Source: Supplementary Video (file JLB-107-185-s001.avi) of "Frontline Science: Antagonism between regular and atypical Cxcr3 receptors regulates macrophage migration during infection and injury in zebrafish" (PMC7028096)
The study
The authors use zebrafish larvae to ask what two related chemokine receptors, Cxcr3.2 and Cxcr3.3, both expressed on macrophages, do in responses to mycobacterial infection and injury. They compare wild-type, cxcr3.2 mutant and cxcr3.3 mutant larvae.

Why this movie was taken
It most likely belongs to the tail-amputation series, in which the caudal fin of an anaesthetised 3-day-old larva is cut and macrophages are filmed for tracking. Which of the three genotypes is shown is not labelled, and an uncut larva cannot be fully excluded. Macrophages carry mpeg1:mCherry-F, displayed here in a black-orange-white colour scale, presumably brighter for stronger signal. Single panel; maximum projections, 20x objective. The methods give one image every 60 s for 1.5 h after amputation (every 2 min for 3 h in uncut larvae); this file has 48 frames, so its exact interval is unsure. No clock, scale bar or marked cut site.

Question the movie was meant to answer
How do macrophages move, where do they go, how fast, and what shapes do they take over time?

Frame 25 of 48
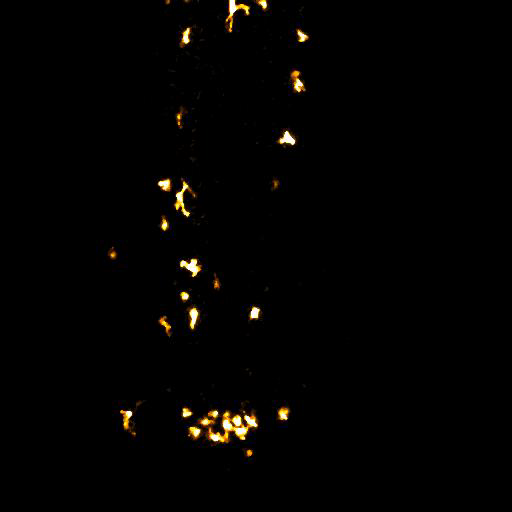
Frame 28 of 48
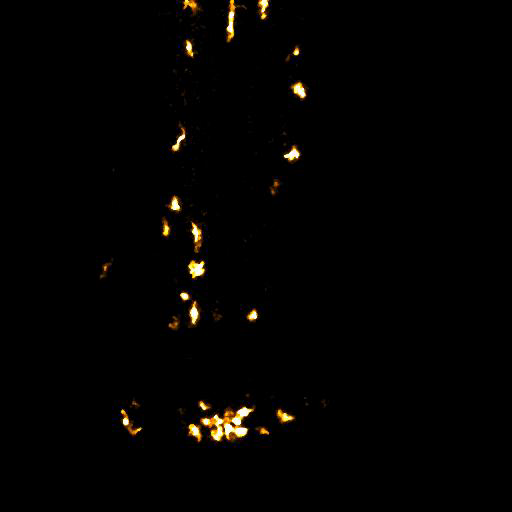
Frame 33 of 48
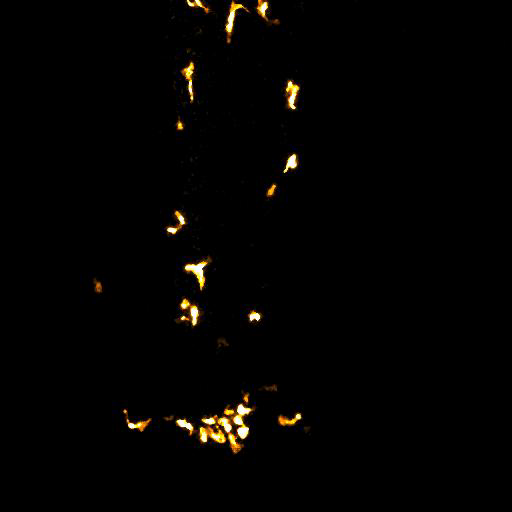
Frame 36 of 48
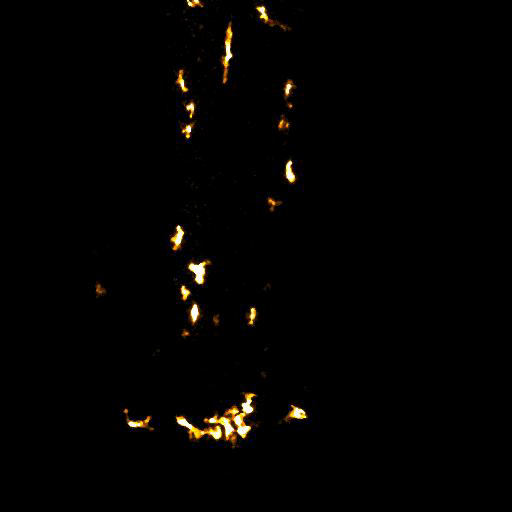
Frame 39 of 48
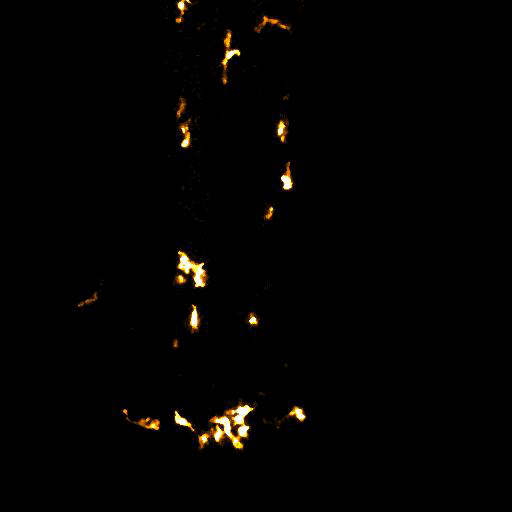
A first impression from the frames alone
A second gathering focus mid-tail draws macrophages from both directions. Frames show a lobed macrophage stopping around frame 24, the branched cell joining it around frames 29-30, and its two former neighbours moving in around frames 36-39. Around frames 35-38 a small macrophage and a dim midline body both move trunkward, against the common direction, and end at or beside the same mass. Queueing explains followers piling up from behind, but not near-simultaneous approaches from the group side. Inference: the mass may be a local attractant source, such as a dying cell or damaged tissue, or its members may recruit others, like a small secondary swarm.

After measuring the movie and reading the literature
Macrophages clump mid-tail, joined from both sides
In one film of one zebrafish larva, four tail macrophages gathered on a fifth that had stalled short of the main group, and two of six cells already past that point turned back towards it, but cells also stalled on the other flank without clumping and an attractant was not shown.

The tests that would settle the cause, namely depth, death and neutrophil markers, a tissue image and more larvae, cannot be run here, and the one field test for a local attractant came out against it. What follows is one clump in one larva.

After a tail cut, macrophages run along the flanks towards the wound. Here one lobed macrophage slows by frame 22 and settles at (196,270) by frame 27. Four cells are seen to join: the branched cell by frame 30, its two neighbours together at frame 38, and a small cell that turns back about 27 px in frames 35-39. A dim body that had passed beside the founder runs back about 65 px in three frames, ends beside the mass and is lost, so its joining is not shown. Of six wound-side cells, two approach, two go on woundward and two stay. A fixed neighbour excludes drift.

Is the clump an attractor? Cells stall in the same distal zone when the clump is left out of the measurement (7.0 to 1.3 px/frame), and on the opposite flank, where no clump forms (7.1 to 0.4). Upstream cells keep their pace, so this is a local stall. Cells from the trunk approach the clump no faster than control points. Wound-side cells on average recede slightly, and 24% of 237 arbitrary points score as high or higher. The same measure finds the wound early, but it could miss a brief, short-range cue. The clump also creeps woundward.

One result favours the attractor. A strict tracker found only one long trunkward run in this movie, the dim body's, and missed the small cell because it touched a neighbour. Reversals are therefore rare here, and the two I confirmed both end at the clump. Such runs are commoner in the two other movies (8 and 7), mostly unchecked by eye; a clear one in s003 has no clump at its end.

I favour a local stall with contact bunching and two coincident back-steps (about 55%), over a real local focus (about 30%) and projection overlap (about 15%). Why cells stall is untested.

The paper does not report the clump. I read its tracking and motility text and opened Figs 5, 6, 7 and 9 and the supplementary tables. The nearest paper opened, PMC7604347, describes vessel-guided routes, reverse migration and mpeg1-positive neutrophils; neutrophil swarms form around a pioneer. What remains new is a two-sided macrophage clump short of the main group, in one of three movies, after a brief search.

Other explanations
1. Local attractant or small swarm (dying cell, lesion, relay by members), about 30%. FOR: S and D reverse in f35-38 with the neighbours' arrival; reversals are rare in this movie; the founder stops first. AGAINST: 4 of 6 wound-side cells do not approach; distal approach is not exceptional; the mass creeps woundward; cells also stall on the opposite flank without a clump. No marker.
2. Projection overlap with unrelated reversals, about 15%. FOR: maximum projection; D vanishes without visible fusion; s003 shows a reversal without a clump, and automated runs are commoner in s003 and s002, though most were not checked by eye. AGAINST: the clumped cells stay together and change shape for 10 frames.
D's identity is open: dim, about 16-25 px/frame in the reversal against a median of 4. An mpeg1+ neutrophil subset is described in PMC7604347; one colour cannot decide.
Drift and splicing are excluded.

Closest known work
Nearest: PMC7604347 (opened by keyword). Larval zebrafish neutrophils and macrophages use abluminal vessel surfaces as highways, accumulate at wounds and reverse migrate; some neutrophils are mpeg1+. Same: lanes, back-movement, a candidate for D. Left as new: a clump short of the main group with joiners from both sides, in one larva.
PMC8298094 (opened by keyword): a non-motile pioneer neutrophil becomes a swarm focus. Same: one cell stops, others gather. Differs: neutrophils, within damaged tissue, chromatin release.
PMC7917198 (opened by keyword): macrophages within 200 µm of a larval tail wound have lower speed, displacement and meandering index. Same: slowing near the wound. Differs: no clumping in the passages read.
PMC4985561 (opened by keyword): fly hemocytes; cue released about 30 min, desensitisation, dithering between two wounds. Differs: species, known sources.
PMC6413720 (opened by keyword): peripheral and CHT macrophages differ in speed; no mid-tail focus in the passages read.
Listings only: PMC7372224, neutrophil swarm relay; PMC13061319, self-made C5a gradients.

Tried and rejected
Pseudo-focus test: mass not exceptional for distal approach. Proximal approach same as at control points. A peak tracker gave 8 trunkward runs in this movie, 15 in s003, 13 in s002, many being linking errors or peak switches. A stricter blob tracker gave 1, 8 and 7; most runs in s002 and s003 were not verified by eye, and of four looked at one s003 run was clear, one s003 dim run looked plausible, and s003 f37-41 and s002 f26-31 were unclear. My first reading of a general weakening throughout the distal tail was narrowed: with the mass left out, upstream cells keep their pace. Brightness as a member count rejected because of saturation. No absolute speeds: pixel size and interval are not stated for this file. Matching to a Fig 7C genotype failed.

